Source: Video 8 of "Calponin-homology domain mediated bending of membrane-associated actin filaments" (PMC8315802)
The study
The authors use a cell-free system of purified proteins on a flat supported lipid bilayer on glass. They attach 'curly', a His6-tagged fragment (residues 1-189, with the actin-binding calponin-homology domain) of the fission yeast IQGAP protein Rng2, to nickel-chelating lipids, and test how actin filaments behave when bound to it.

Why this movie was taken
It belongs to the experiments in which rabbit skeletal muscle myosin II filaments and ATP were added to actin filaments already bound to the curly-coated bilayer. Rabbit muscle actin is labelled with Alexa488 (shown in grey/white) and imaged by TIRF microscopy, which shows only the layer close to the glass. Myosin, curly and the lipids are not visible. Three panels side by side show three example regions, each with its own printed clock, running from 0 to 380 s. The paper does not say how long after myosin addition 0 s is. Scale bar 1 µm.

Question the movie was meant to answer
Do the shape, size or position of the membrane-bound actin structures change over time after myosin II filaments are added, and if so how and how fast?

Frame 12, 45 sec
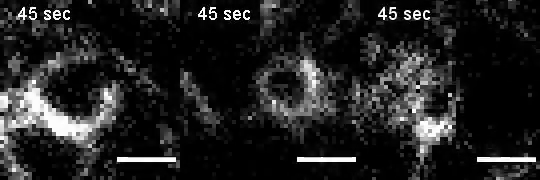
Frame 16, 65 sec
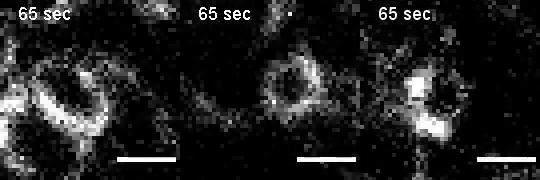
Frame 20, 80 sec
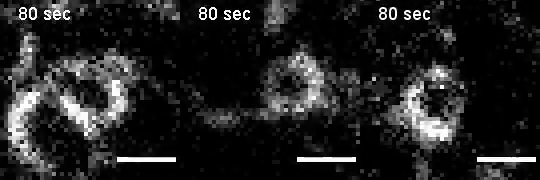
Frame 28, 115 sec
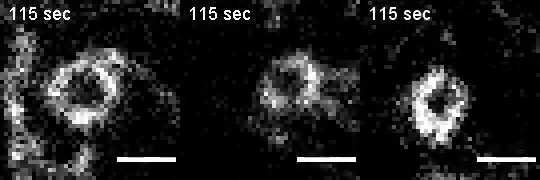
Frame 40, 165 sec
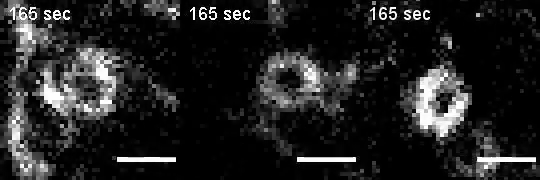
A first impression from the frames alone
A ring of actin, curly and myosin narrows without visible loss of actin, then stalls with an open centre. Seen: the loop narrows from about 1.3 to 1.1 µm outer width by 75 s, then only slowly to about 0.95 µm. It keeps an open centre to 380 s and its total actin signal does not fall. Known: curly alone bends filaments into rings of about 0.9 µm wall to wall, and this ring ends near 0.6 µm. Inference: filaments slide to overlap more around the loop, as in a minimal contractile ring with no added crosslinker beyond curly and myosin. The stall could mean overlap is used up, bending resistance balances the motor, or motor drive falls. Myosin is unseen, and there is no matched control in this movie.

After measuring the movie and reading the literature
Actin ring shrinks, brightens evenly, then nearly stops
One small actin ring on an artificial membrane with added myosin shrank by about a third, mostly in the first minute or so, kept about the same actin signal and then nearly stopped with its centre open; of six rings measured only this one did all of that to the end, and why it stopped is untested.

No ATP-free, inhibitor or labelled-myosin movie is available, and no no-myosin movie I opened lasts as long as this one. What drives this ring, and why it slows, is therefore untested here.

What is seen is one ring. In region 2, fitted in 77 unique frames, the blur-corrected wall-to-wall diameter falls from 1.03 to 0.67 µm. It narrows at 3.65 nm/s for 75 s, then at a few tenths of a nm/s, and at 0.11 nm/s in the last 100 s. "Stall" is fair for the end, though the approach is uneven creep. The centre is as open as a thin blurred ring of that size should be, and blur cannot create the plateau.

The actin signal does not fall. Wall brightness rises as diameter to the power -1.04 +- 0.08, which rules against loss in step with circumference. It does not prove conservation: images are clipped at black, there is no bleaching reference, and neighbouring filaments leave and join.

The count matters. Of six myosin rings in this movie and Video 7, three narrow fast then slowly, but only this one stays open and nearly stopped to the end. One stays open for about 180 s and then becomes an arc, one merges, and three fill in. Diameter times brightness is roughly steady in three of six; two gain actin signal and one is too saturated to test.

I then tested rings without myosin. In Video 1, three of three closed rings held their size for 32-70 s, with slopes between -0.18 and +0.45 nm/s. Narrowing is seen only while a filament is still winding or closing. This supports, without proving, that myosin causes the fast phase. It says nothing on slow creep over 380 s.

The best reading is myosin-dependent tightening of a coiled or overlapping loop. Sliding filaments and one tightening coil predict the same brightness law, so the first reader's "sliding to more overlap" is one option. Bright sectors turn counter-clockwise early and then hardly turn. Region 3 keeps narrowing while this ring nearly stops, which argues against a chamber-wide loss of drive.

The paper reports contraction, mean rate, rotation and end curvature, and Fig. 3E appears to show this ring. I found no time course, slowing or actin accounting in the parts read. The nearest outside result is asymptotic constriction of anillin-actin rings; Rng2's actin-binding domain also inhibits muscle myosin sliding. What is left as new is one ring's slowing and its near-constant signal: modest, and needing many rings with raw intensities and fresh ATP.

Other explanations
1. Filament loss in step with circumference: <5%. It predicts flat amplitude; seen 1.5-fold rise. 
2. Uptake of neighbouring filaments hiding bleaching or loss: about 30% that it contributes materially. For: arms vanish; two other rings gain signal; amplitude x D fell 8-28% in no-myosin rings of constant size over 32-70 s under different imaging, so bleaching can matter. Against: a balance exact enough to give D^-1.04 is needed. 
3. Narrowing by curly alone: about 7%. For: D falls 1.01 to 0.90 in Video 2 as the filament winds and 1.12 to 0.96 in Video 1 ring S while it closes. Against: once closed, 3 of 3 hold their size; slow drift beyond 70 s is untested. 
4. Plateau made by blur: rejected; blur makes small rings look smaller still. 
5. Early speed inflated because the ring is tangled with the bundle above: about 25% contribution; it still narrows 0.93 to 0.785 after 25 s. 
6. Motor drive falling (ATP 0.1 mM; Rng2CHD inhibition): about 20%. Against a chamber-wide fall: region 3 keeps narrowing meanwhile (rms width 0.75 to 0.58). Local loss of myosin is untested. 
7. Overlap used up, or bending resistance: each possible, neither testable here.

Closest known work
PMC8319318 (opened by passages), nearest for the kinetics: anillin-actin rings constrict asymptotically, fitted by an exponential, and two-filament sliding slows as overlap grows. Same: decelerating constriction of a reconstituted actin ring. Differs: passive crosslinker, rings several µm wide, no myosin or curly. 
PMC8315802 (source, opened): same ring, contraction, mean rate, end curvature. 
PMC9610768 (opened by passages): Rng2CHD strongly inhibits actin sliding on muscle myosin II; a reason for slowness; no membrane or rings. 
PMC8050101 (opened by passages): contractile rings in vesicles, with bundlers. 
PMC5584170 (abstract opening only): actin homeostasis in ring contraction. 
Left as new: one ring's time course of slowing and its near-constant actin signal with curly plus myosin.

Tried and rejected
Single-exponential and linear fits to D(t). Blur as source of the plateau. Upper-left bundle as bleaching reference: it moves (53.6 to 12.0 to 29). Filament-loss model. My earlier suggestion that rings with more actin fill in: dropped, because display scales differ between movies and numbers are too few. Fits of filled rings below about 0.5 µm, and of region 1 after 160 s (centre/amplitude 0.7-1.2), are not reliable diameters. Automated ring picks in Video 1 were mostly bundles and ring Q was first fitted off-centre; replaced by three rings checked by eye and refitted. Ring C after 440 s is an open arc, not used.

